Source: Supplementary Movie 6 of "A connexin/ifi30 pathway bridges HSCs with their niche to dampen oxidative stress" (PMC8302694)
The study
The authors study how blood stem and progenitor cells and the surrounding cells of their embryonic niche in the tail handle reactive oxygen species. One approach is to block connexin channels (gap junctions) with the drug heptanol.

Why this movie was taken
Connexins act in many tissues, so the authors checked the cardiovascular system under the drug. This is a time-lapse of the heart of a living myl7:DsRed embryo, 48 hours post fertilization, treated with 50 µM heptanol, the dose used in the study. DsRed (red-orange) marks the myocardium, the heart muscle. There are two panels: left, a colour transmitted-light view; right, red fluorescence on black. The paper does not say whether the panels were recorded simultaneously or at the same scale. An untreated embryo and a 1 mM dose were filmed separately. No clock or scale bar is visible in the frames supplied; frame interval and playback speed are not stated. The identification rests on the authors' movie list, file order and the view.

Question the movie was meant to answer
How does the heart behave in an embryo exposed to this dose of heptanol?

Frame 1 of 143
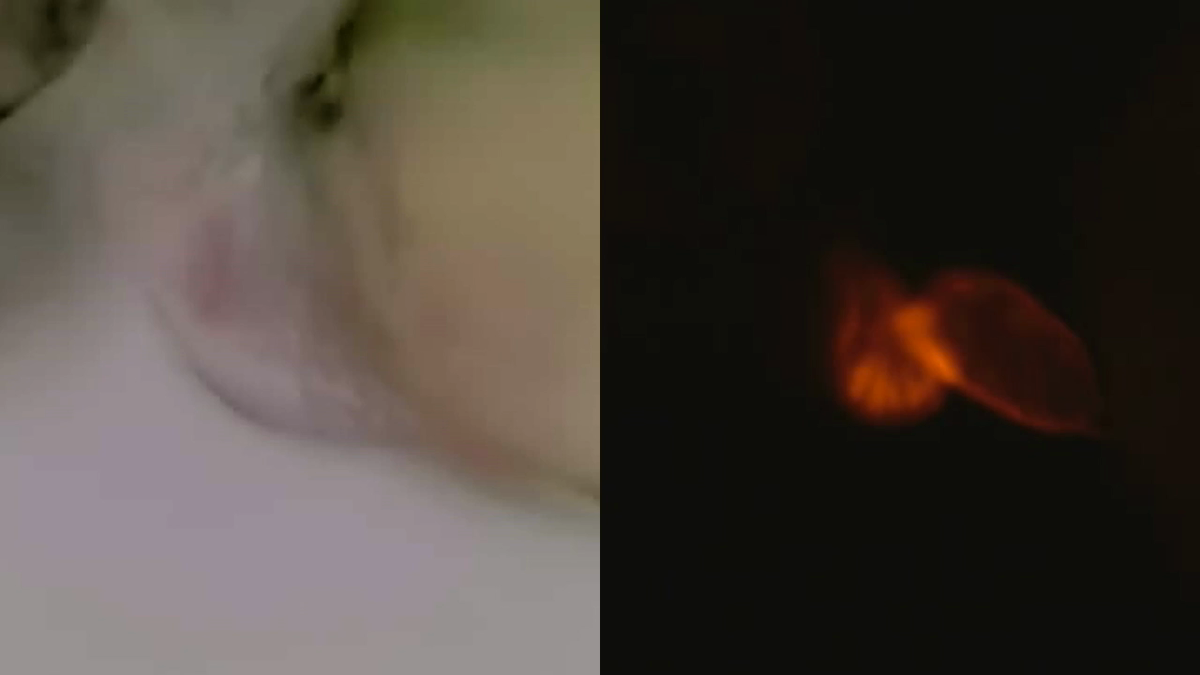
This is a two-chambered embryonic heart, a muscular tube pumping blood from the yolk side toward the head. DsRed, made only in myocardium, outlines a wide, thin-walled chamber next to the yolk, which I read as the atrium. A smaller, brighter chamber on the head side is the ventricle, and a faint extension from it is probably the outflow tract. The bright band between them marks the atrioventricular junction.

Normally, pacemaker cells at the venous inflow start each beat. Current passes between cardiomyocytes through connexin channels, sweeps the atrium, slows at the atrioventricular canal so the ventricle can fill, then excites the ventricle. Heptanol can close these channels, and at high doses also affects other membrane channels. Serious uncoupling should therefore slow, block or fragment the beat; the test is whether 50 µM does so.

At this moment the atrium appears full, its wall stretched into a thin rim, while the ventricle looks contracted, its muscle gathered into bright, ridged folds. That fits ventricular systole with atrial filling, though one frame cannot show motion. Both chambers have formed, and a reddish patch in the transmitted view suggests blood in the heart region, with no obvious gross pericardial swelling.

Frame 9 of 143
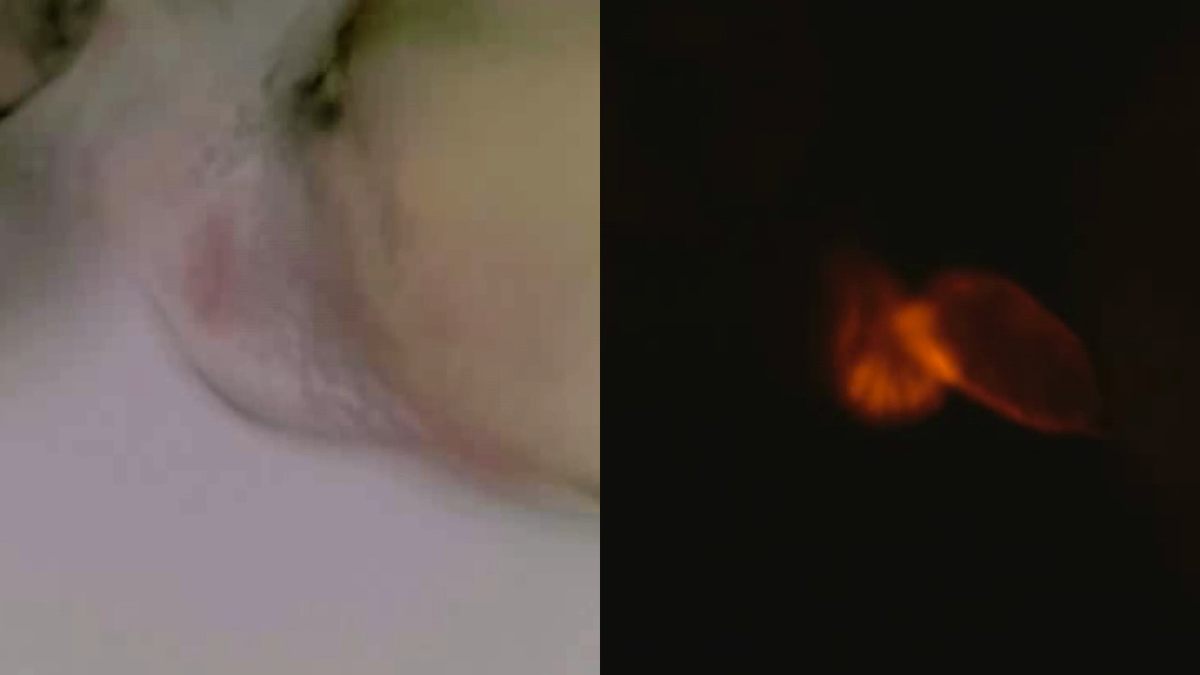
The heart cannot be judged for rhythm yet, because this opening shows a single DsRed moment held on screen. The atrium stays distended behind its thin muscle rim, the ventricle keeps the same ridged folds, and the atrioventricular band neither narrows nor shifts; nothing moves, not even by the small amounts a resting heart would drift. Blood still appears as a reddish patch in the heart region. It looks crisper, but so does the surrounding tissue, so this is the picture sharpening and not filling.

The stillness therefore says nothing about a pause, slowed pacing, blocked conduction or arrest under heptanol. The untreated and 1 mM movies open with the same held picture, so it belongs to the recording and not to the drug. My reading of frame 1 stands: a full atrium beside a ventricle whose muscle is gathered into folds. The informative event will be whether the atrium contracts and the ventricle then fills and follows.

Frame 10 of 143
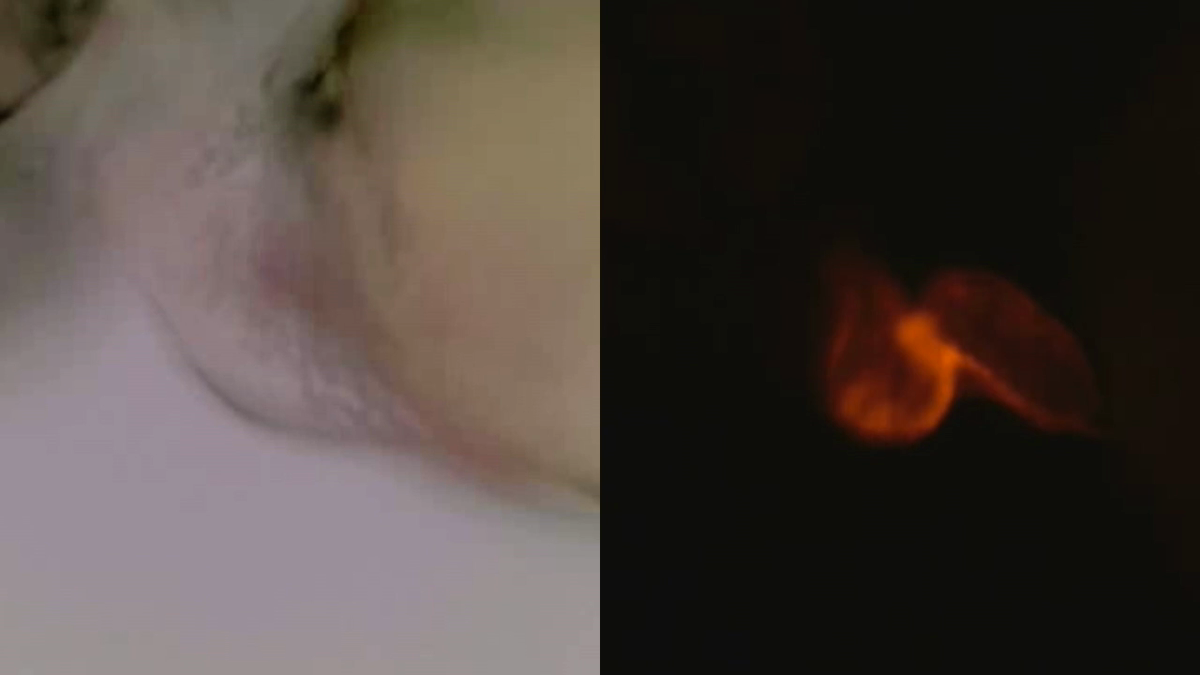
The heart is beating: the ventricle is relaxed and full at frame 10. Its ridged muscle has opened into a rounded, thinner wall around a darker lumen, and its outer curve bulges away from the atrioventricular junction. This supports my first reading of the folds as contracted muscle, and it rules out arrest. The step looks instantaneous only because the frames before it were one held image, so it says nothing about how fast the ventricle relaxes.

The atrium has become smaller: its lower wall near the junction has moved well inward and its roof has sunk slightly. Narrowing from both sides while the ventricle is full fits an atrium that has pushed blood across the junction. Some of the shift could be the filling ventricle pulling on the junction, so active atrial contraction is likely but not proved. Blood in the transmitted view now lies closer to the yolk, the opposite of atrium-to-ventricle flow, so the two panels may not be synchronised. Under 50 µM heptanol the ventricle can still relax and fill; rate and conduction remain open.

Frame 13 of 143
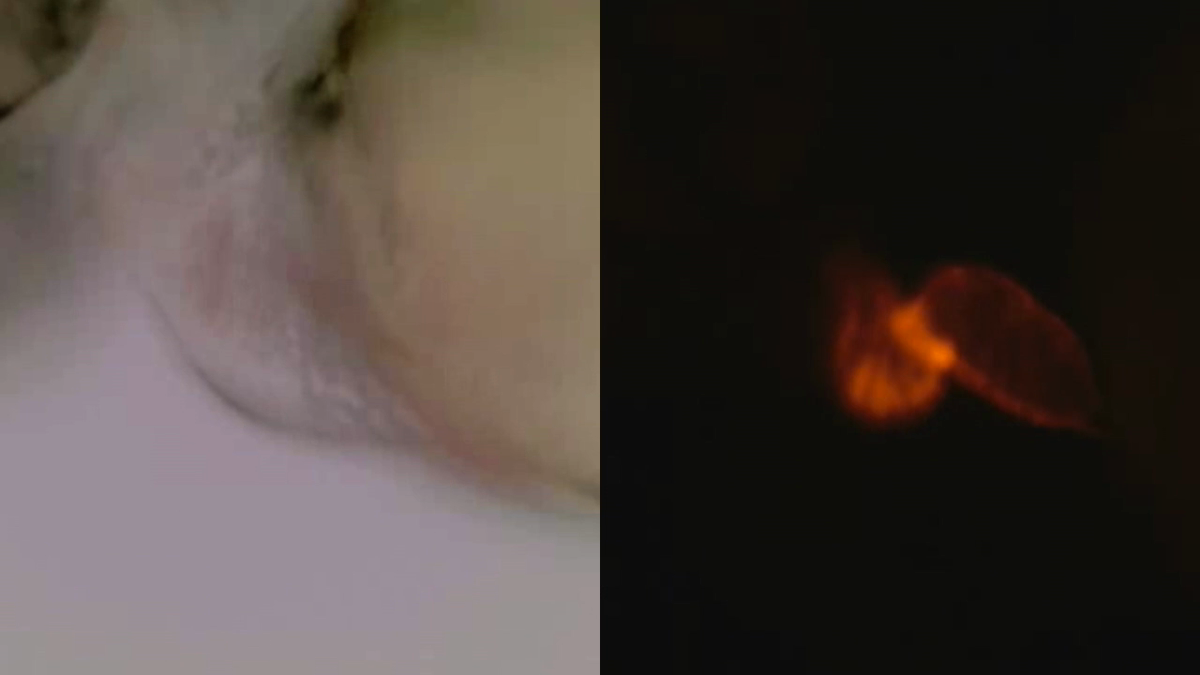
The ventricle now contracts and the atrium refills, so the two chambers change in opposite directions, as expected of a working pump. After no visible change through frame 12, a single step shrinks the rounded ventricle: its outer wall draws toward the atrioventricular junction and its muscle gathers again into bright ridges around a smaller lumen. Its outline falls by roughly a fifth. The atrium deepens, mainly because its roof lifts while its lower wall thins and moves slightly outward, which fits venous blood entering as atrial muscle relaxes.

This alternation suggests that excitation still reaches and recruits the ventricle under 50 µM heptanol, probably through sufficiently coupled cardiomyocytes. The atrial wave itself is not resolved, so conduction delay cannot be judged. New heart images arrive only every third frame, so the heart may pass through much of a beat unseen between them.

In the transmitted view, faint blood has shifted headward, to roughly where a filling ventricle would lie, while the DsRed ventricle is contracted, again suggesting that the panels are out of phase.

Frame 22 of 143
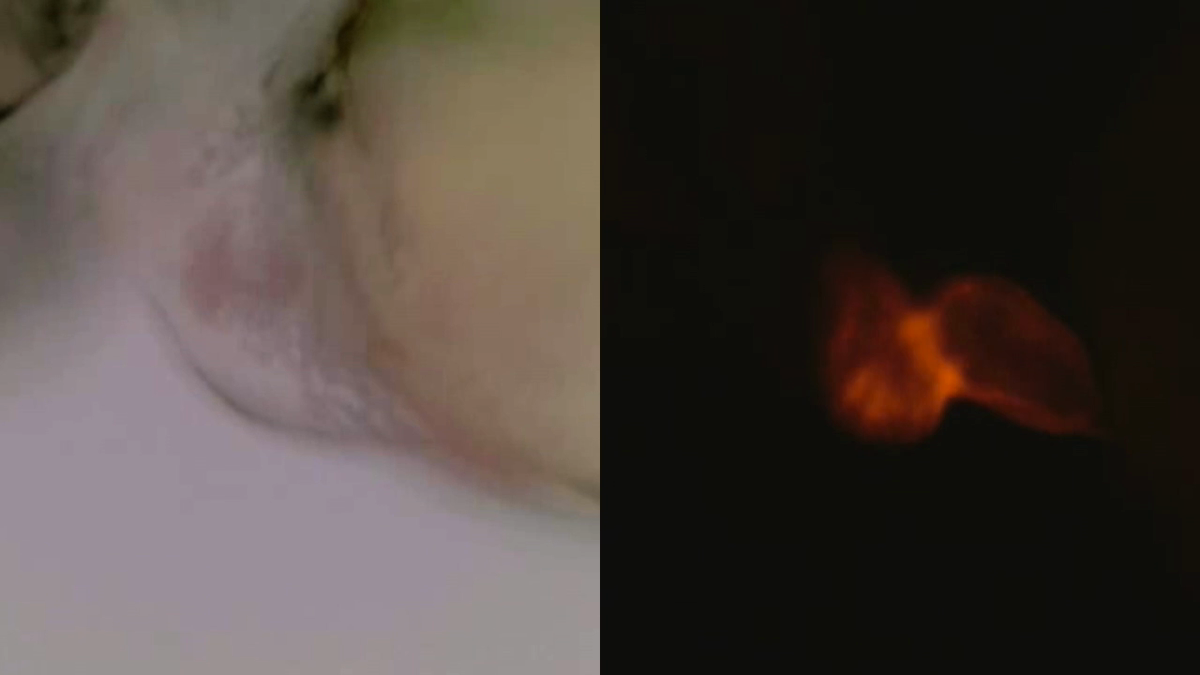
The heart goes through another filling: the ventricle takes in blood as the atrium shortens, in two visible steps. At frame 19, after near-identical contracted images, the ventricle begins to widen and the atrium's lower wall pulls inward, as expected if atrial muscle is already shortening. At frame 22 the ventricle is clearly larger, its folds spread into a broader wall. The atrium is now shallower because its roof has sunk, but its lower wall next to the junction has swung outward with the lengthened atrioventricular band. That outward swing is not active shortening of the lower wall; the junction is probably being dragged toward the ventricle, and the fullest moment may have passed between images.

The order, atrial lower wall first and ventricular enlargement next, fits atrial contraction driving ventricular filling under 50 µM heptanol, probably because enough connexin coupling remains.

In the transmitted view, blood gathers into a compact patch on the head side, this time matching ventricular filling, so the panels' timing remains unresolved. The abrupt steps cannot give heart rate or atrioventricular delay, so subtler slowing is not excluded.

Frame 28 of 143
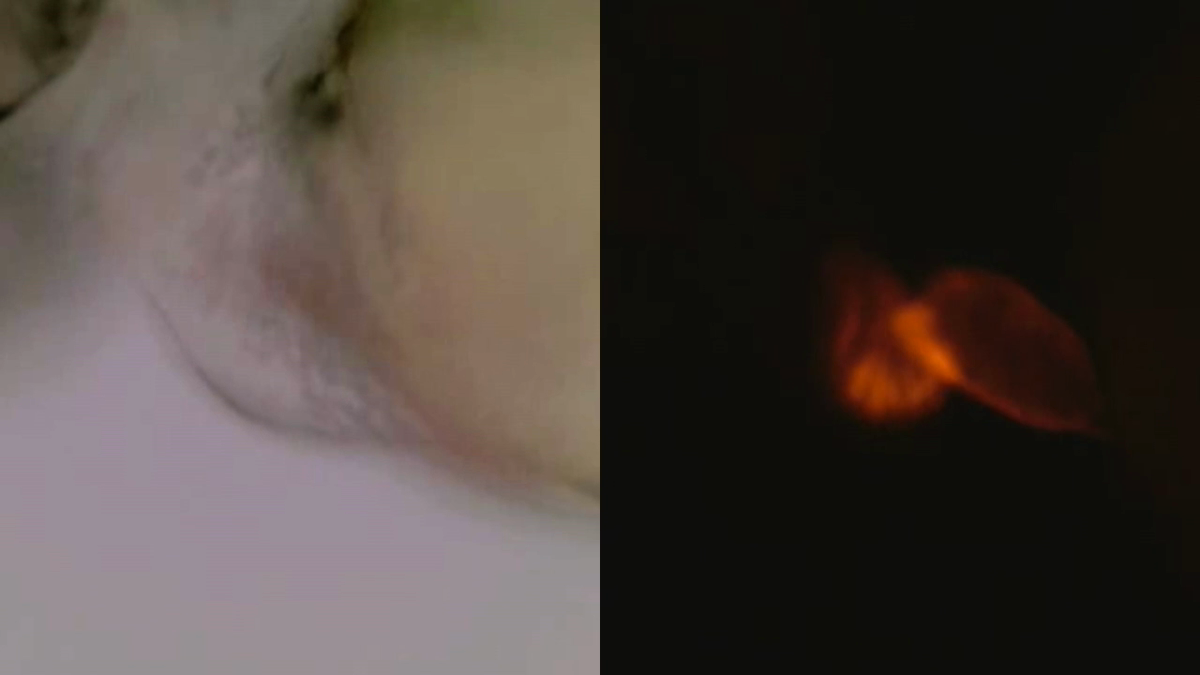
The ventricle completes the beat that followed its filling, contracting in two visible stages as the atrium refills. At frame 25 its outer wall draws in toward the junction and its muscle gathers into bright ridges; at frame 28 it tightens further. The ridges form together across the visible wall and no region is left bulging, so under 50 µM heptanol excitation probably still recruits the ventricle as a unit rather than in uncoupled patches. Meanwhile the atrium's roof lifts and its lower wall bows out slightly and thins, as expected when relaxed muscle stretches around incoming venous blood.

The atrioventricular band shortens and brightens, probably because the canal narrows, which would limit backflow; no valve is visible here. Because frames 22, 25 and 28 follow one another smoothly, the frame 22 ventricle was probably already starting to contract.

Blood in the transmitted view leaves the head-side patch and collects beside the yolk, which would match atrial filling. One matching stretch does not show that the panels are synchronised, given the mismatches at frames 10 and 13.

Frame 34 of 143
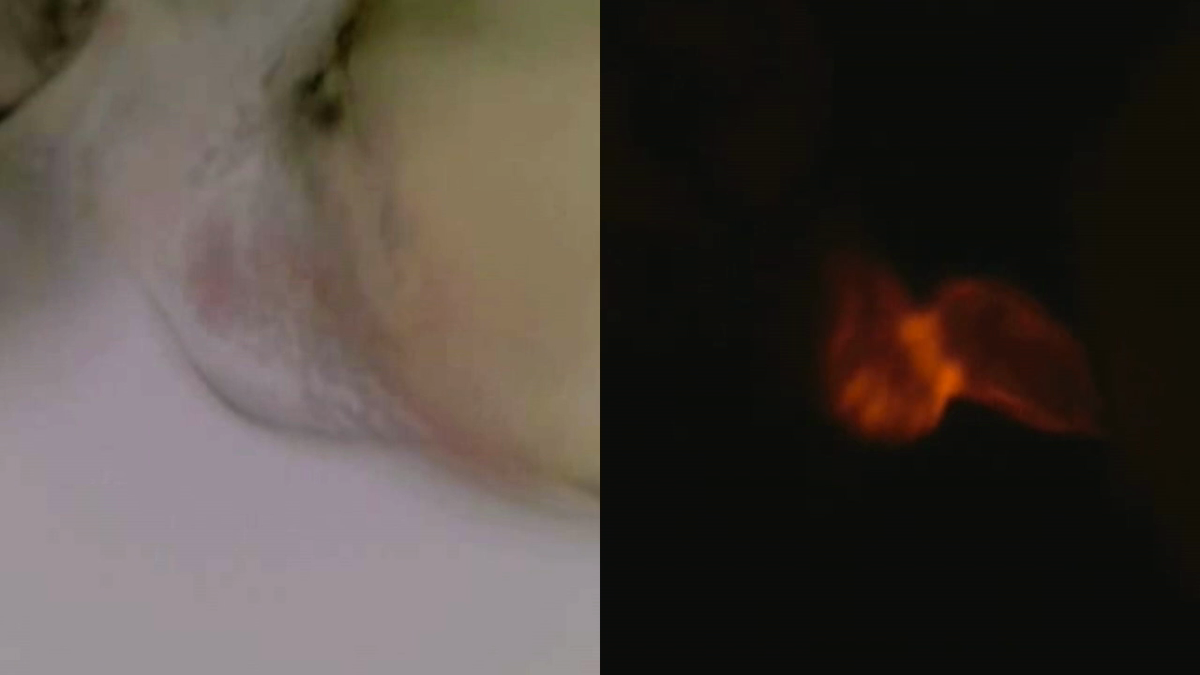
The heart fills again: at frame 34 the ventricle is large and the atrium shallow. Both chambers hold the contracted arrangement through frame 33. At frame 34 the ventricle's ridged muscle has spread and its outer wall bulges outward, while the atrium's roof has sunk. Its lower wall near the junction has not pulled in; it is displaced slightly outward together with the lengthened, bent atrioventricular band, probably drawn by the ventricle. The arrangement closely matches frame 22, which passed straight into contraction, so this heart is probably at or just past its fullest point, the atrial shortening having happened between images.

Large ventricles have appeared at frames 10, 22 and 34, so the beat recurs under 50 µM heptanol with no sign of arrest. The even spacing should not be read as the rhythm: only about four distinct images separate these points, the three are not the same phase, and unseen beats could lie between them.

Blood forms the head-side patch by frame 31, while the DsRed ventricle is still contracted, so the panels are offset in time.

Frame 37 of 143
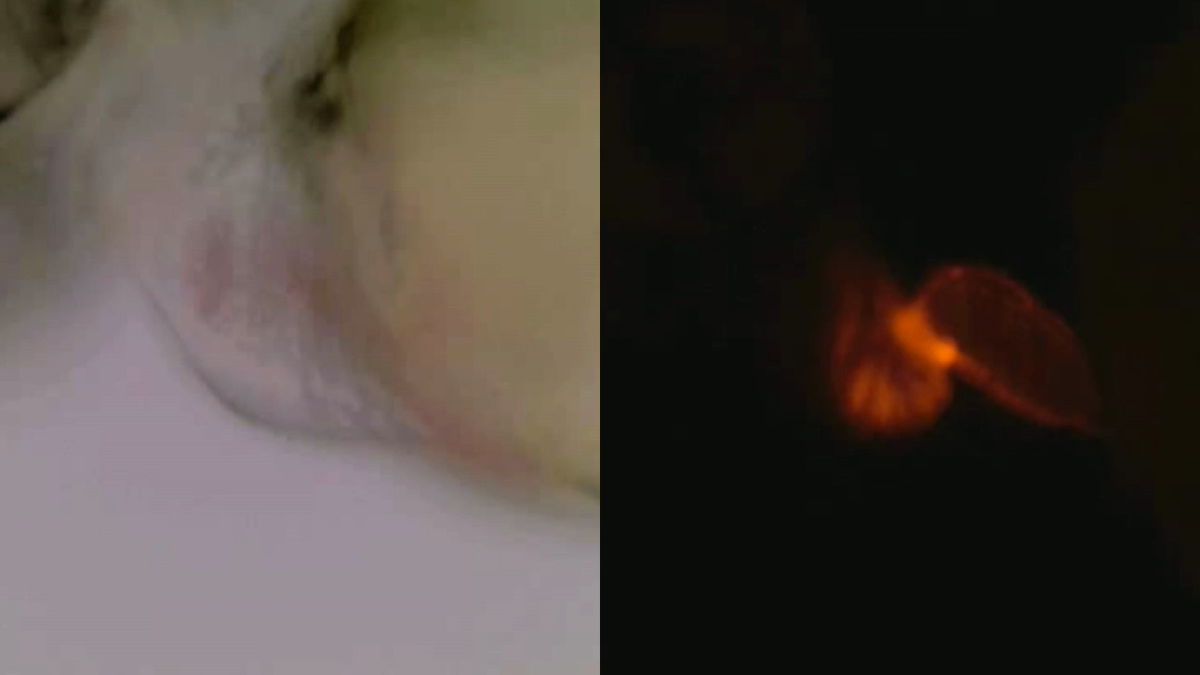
The heart is probably in its next filling phase under 50 µM heptanol, with the atrium shortening from below. Between frames 34 and 37 the ventricle becomes somewhat smaller and its ridges sharpen, the atrium's lower wall swings well inward, its roof lifts, and the atrioventricular band shortens to a bright lower spot. Taken alone this could be early ventricular systole. But the same arrangement appeared at frame 19, when a contracted ventricle had just begun to widen and the atrial lower wall to pull in, whereas contraction at frames 25 and 28 looked different: a long band and a lower wall bowed outward. A whole contraction and the start of the next filling have therefore probably passed between these two images.

That makes the sampling too coarse to follow every beat. The alternation of the chambers is still clear, but the number of frames between one phase and the next cannot be read as conduction time, and modest delay would be hidden.

Blood in the head-side patch narrows and redness grows nearer the yolk; with the panels' timing unmatched, this only shows that blood is moving.

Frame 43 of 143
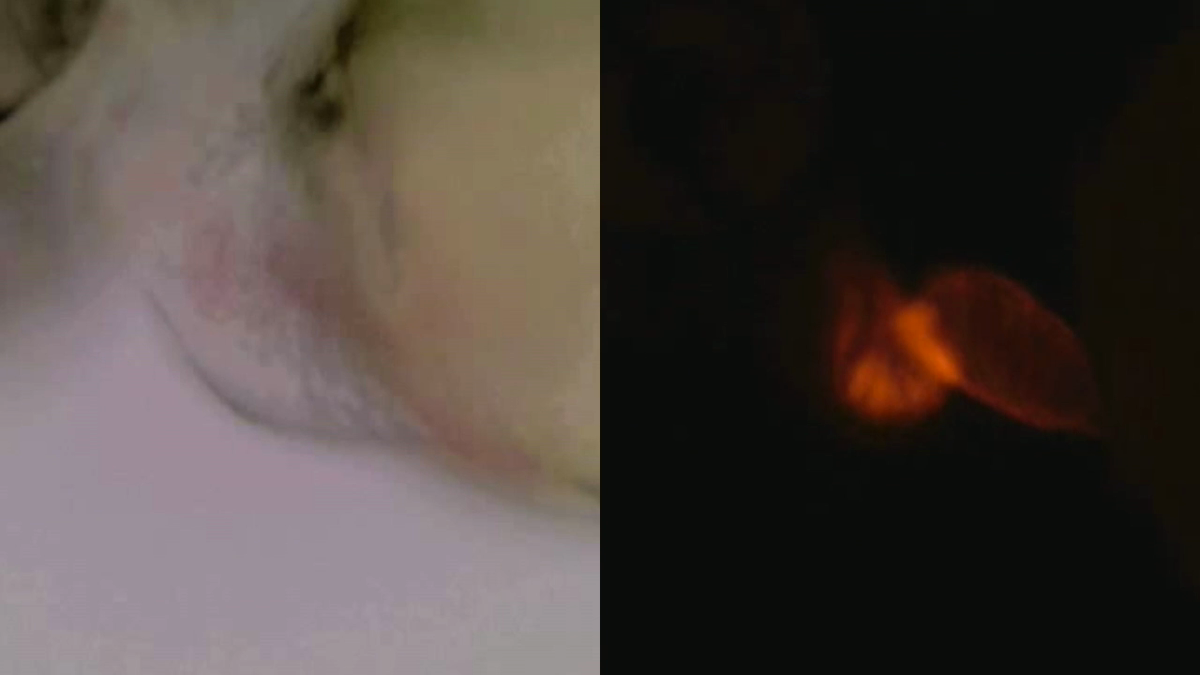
The ventricle contracts under 50 µM heptanol while the atrium fills. At frame 40 its lower wall draws up toward the atrioventricular junction and its ridges crowd around a smaller lumen, and by frame 43 it tightens a little further. These two images closely match frames 25 and 28, so the squeeze follows the same course in another beat and the drug has not visibly disrupted the ventricle's collective shortening. Peak filling itself was missed between frames 37 and 40. The atrium's lower wall bows outward and thins, as expected when relaxed muscle stretches around venous blood.

The atrioventricular band lengthens and loses its bright lower spot as the ventricle contracts, so I was wrong to treat its length as a guide to canal opening; tilt and ventricular pull probably matter too.

In the transmitted view, blood darkens beside the yolk, then the head-side patch pales. That is consistent with blood moving through the heart, though panel timing remains uncertain.

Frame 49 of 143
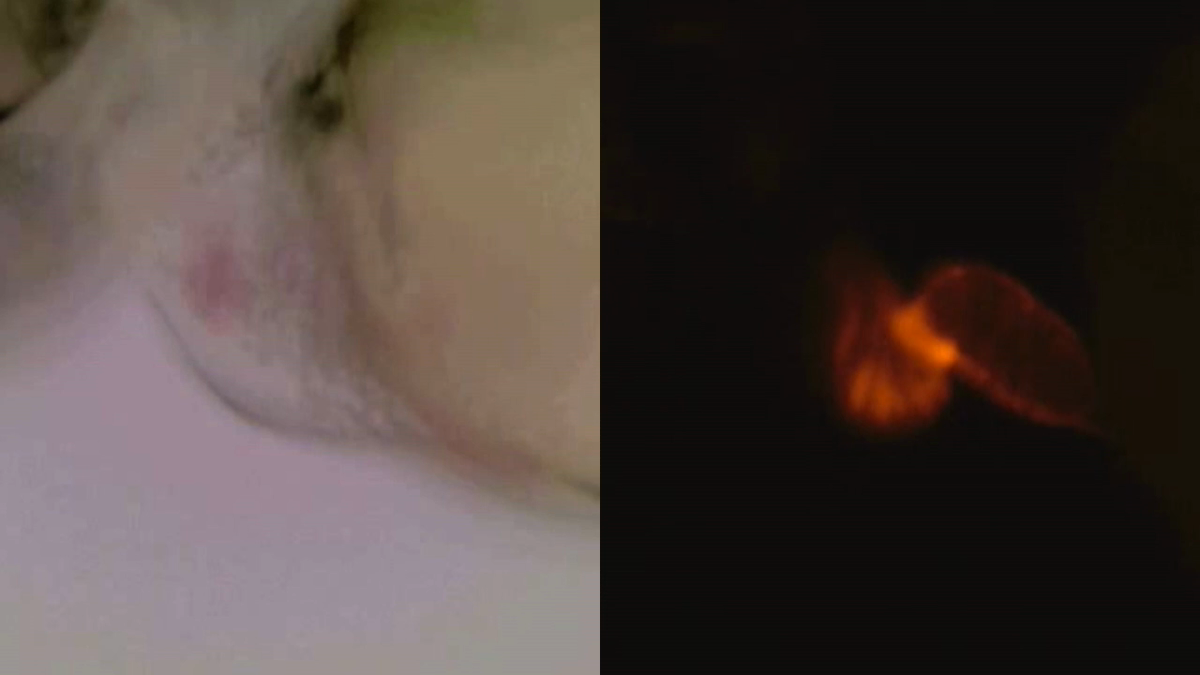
The ventricle relaxes in two steps and begins to refill while the atrium shortens. At frame 46 it barely changes: a bright spot returns at the lower end of the atrioventricular band, and the atrium's lower wall straightens slightly. At frame 49 the ventricle is clearly larger, with its outer wall lower and its ridges spread apart. The atrium's lower wall moves inward, consistent with muscle shortening as it empties. This runs on smoothly from the contracted images at 40 and 43, so the short band with its bright spot most likely marks the start of filling; ridges remain because the ventricle is only partly filled.

Across frames 40 to 49 one beat is therefore followed in order: ventricular contraction, atrial shortening, ventricular refilling. No beat is visibly fragmented under 50 µM heptanol, though the spacing of distinct images is too coarse to time it.

Blood again forms a compact head-side patch at frame 49 as the yolk side pales. It enlarges with the ventricle here but preceded filling at frame 34, so the offset varies and the panels were probably recorded separately.

